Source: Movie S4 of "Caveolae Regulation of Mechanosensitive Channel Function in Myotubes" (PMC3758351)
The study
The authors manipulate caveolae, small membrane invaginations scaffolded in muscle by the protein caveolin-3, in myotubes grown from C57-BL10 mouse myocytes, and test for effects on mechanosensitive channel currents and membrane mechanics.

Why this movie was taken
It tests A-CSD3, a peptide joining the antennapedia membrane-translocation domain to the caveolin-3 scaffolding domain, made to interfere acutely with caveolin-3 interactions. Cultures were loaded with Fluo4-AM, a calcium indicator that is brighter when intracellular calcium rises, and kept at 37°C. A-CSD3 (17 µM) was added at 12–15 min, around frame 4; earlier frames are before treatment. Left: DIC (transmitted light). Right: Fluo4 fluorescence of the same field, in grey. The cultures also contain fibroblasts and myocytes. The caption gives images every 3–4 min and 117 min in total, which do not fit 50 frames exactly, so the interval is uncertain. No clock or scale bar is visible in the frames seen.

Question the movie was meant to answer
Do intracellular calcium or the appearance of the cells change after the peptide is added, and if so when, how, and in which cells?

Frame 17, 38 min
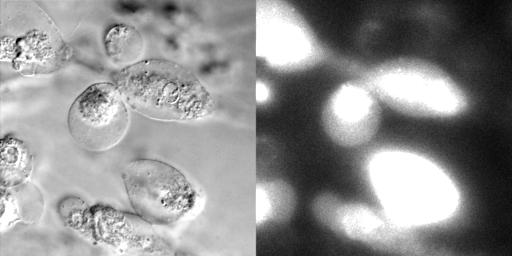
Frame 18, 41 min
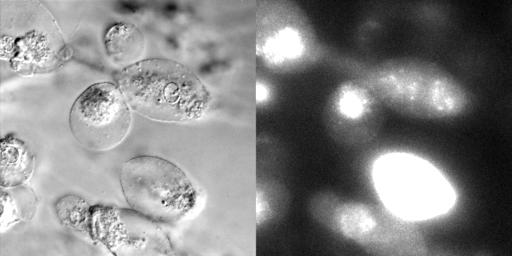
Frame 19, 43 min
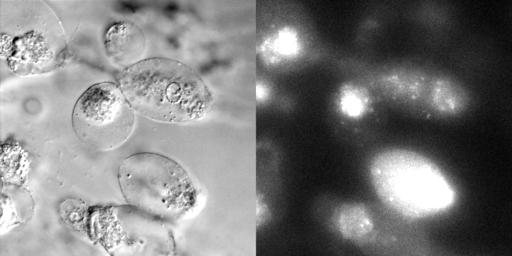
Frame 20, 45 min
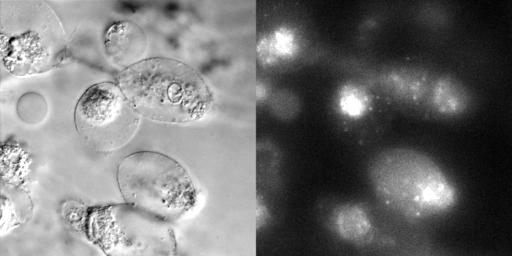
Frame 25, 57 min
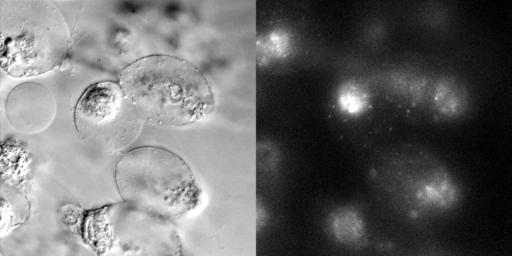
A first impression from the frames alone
Free dye leaves long before the membrane gives way, so there are two separate stages of permeability. Seen: the near myotube swelling drains at about 38-41 min and the spindle cell at 43-57 min. Both keep smooth, inflated outlines, and the near swelling keeps growing, until they collapse at 69-72 min. The round bleb and far swelling stay inflated to the end. Known: a membrane that passes small solutes but traps macromolecules swells by colloid osmosis. Inference: the first lesion passes Fluo4-sized molecules but holds proteins, and bursting is a later mechanical event. The long gap at single-cell level is unusual and could separate a peptide-induced pore, a calcium-activated death pore and simple tearing.

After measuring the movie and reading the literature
Swollen dying muscle cells lose dye before bursting
After a caveolin-3 peptide was added, muscle cells ballooned and lost the signal of their small calcium dye while the balloons stayed whole, and three neighbouring balloons then collapsed within one frame interval, which fits the known leak-then-burst order of swelling cell death but does not prove that proteins were held back.

Untested first: without size markers, a protein assay or a second dye, this movie cannot show that the first leak holds proteins, nor what makes it.

What is seen is real. After the calcium dye brightens, clear balloons form. In 5 of 5 compartments traced, the dye signal falls with time constants of 1.3-2.3 frames while the outline remains. Summed signal ends below its starting level in 4 of 5 boxes; the far swelling is the exception. This favours loss of dye over a return of calcium to rest. After the dye reaches its floor, 3 of 4 trackable compartments keep growing; the spindle balloon does not.

Three of six balloons then collapse between frames 30 and 31: the near swelling, the spindle cell and the bottom cell. The field did not shift, and the far swelling and left vesicle did not change. The three lie along a contact or near-contact chain through the round bleb, although that bleb kept most of its outline. A shared trigger is likely, so the delay is not a clean property of each cell. The delay is also uncertain at its start: the cells are clipped at white until frames 17-19, and glow beside them falls from about frames 13-16. The gap is 11-13 frames from the visible fall, but about 6 from near-complete loss.

The inference of a protein-tight first lesion fares worse. Persistent refractive contrast would support it. It is kept in 2 of 5 compartments (far swelling, left vesicle), mixed in the near swelling and against in the spindle and round bleb. The vesicle's values only just exceed the sham range. The two supporting compartments never burst. I therefore lower the colloid-osmotic reading to about 55%, resting mainly on growth after dye loss. DIC depends on focus and shape, so the contrary results do not refute it either.

The MβCD movie has no such balloons and cannot test the order. The source paper reports influx, contraction and released membrane, and Figure 4B and supplement S7 plot the Fluo4 fall, but the passages read do not discuss dye escape or collapse. The nearest paper opened shows Fluo-4 rise, a swelling bleb, size-dependent osmotic protection and Fluo-4 loss in ferroptosis; NINJ1 work already separates small-dye leak from rupture. New here are the setting and one synchronous collapse in one field. The practical point, an inference, is that the late fall in Figure 4B may reflect lost dye rather than restored calcium.

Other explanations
1. First lesion also passes protein and balloons persist as passive shells: about 25%. For: relief loss in round bleb and spindle; spindle growth stops near f23; remnants hold shape for 45 min. Against: growth after the floor in 3 of 4.
2. Dimming is a fall in calcium, not dye loss: about 12%. For: no second dye; far box stays above its start (34.7 vs 22.5). Against: 4 of 5 boxes below start, no recovery, swollen ghost-like cells.
3. Dilution plus bleaching as main cause: about 5%. Summed signal, which dilution alone does not lower, falls 158.5 to 45.1 (near) and 176.5 to 44.4 (spindle) over f15-25 despite clipping; late slopes are near zero in 4 of 5 ROIs, while near falls 1.7 per frame.
4. Collapse triggered by contact, local flow or another shared cause, not by each membrane's own limit: about 60% (separate question from 1-3). For: 3 of 6 balloons in one interval. The three lie in a contact or near-contact chain through the round bleb. Against contact: that bleb kept most of its outline. A local flow cannot be excluded; a whole-field shift is.

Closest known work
Nearest: PMC8167089 (opened). Ferroptosis: Fluo-4 rise, rounding, single swelling bleb, then breakdown with Fluo-4 loss; nanopores of a few nm, PEG size protection. Same: calcium rise, ballooning, Fluo-4 loss. Differs: there Fluo-4 loss is put at final membrane disruption; here 5 of 5 compartments keep an outline after it.
PMC10987646 (opened): small-dye permeability separated from rupture and LDH release; balloons kept without NINJ1, lost in wild type. It already holds the two-stage logic, with genetics and size markers.
PMC6294780 (opened): restrictive pores, swelling, sudden rupture with protein permeability.
PMC10657445 (opened): swelling activates NINJ1; PEG4000, not PEG400, delays permeabilisation.
PMC5624784 (abstract only): P2X7 dye pore to about 900 Da.
Left as new: the setting (caveolin-3 peptide, muscle culture) and the same-interval collapse of 3 neighbouring balloons, in one field.

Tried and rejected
Wrong-seed circle fit failed; the reseeded fit is used for no claim. A check's line tracker jumped in several frames; a check replaced it, and its cut-off sham was completed in a check. 'Far vesicle' ROI in a check was misplaced, not used. First bottom-cell ROI gave z 1.4; better-placed ROIs gave 6-22, while the dark band gave 2.2 and interior 4.3. Stage or focus jump at f31: rejected. Movie S5 as a repeat: rejected. Leaky plasma-membrane-vesicle search: no direct match.

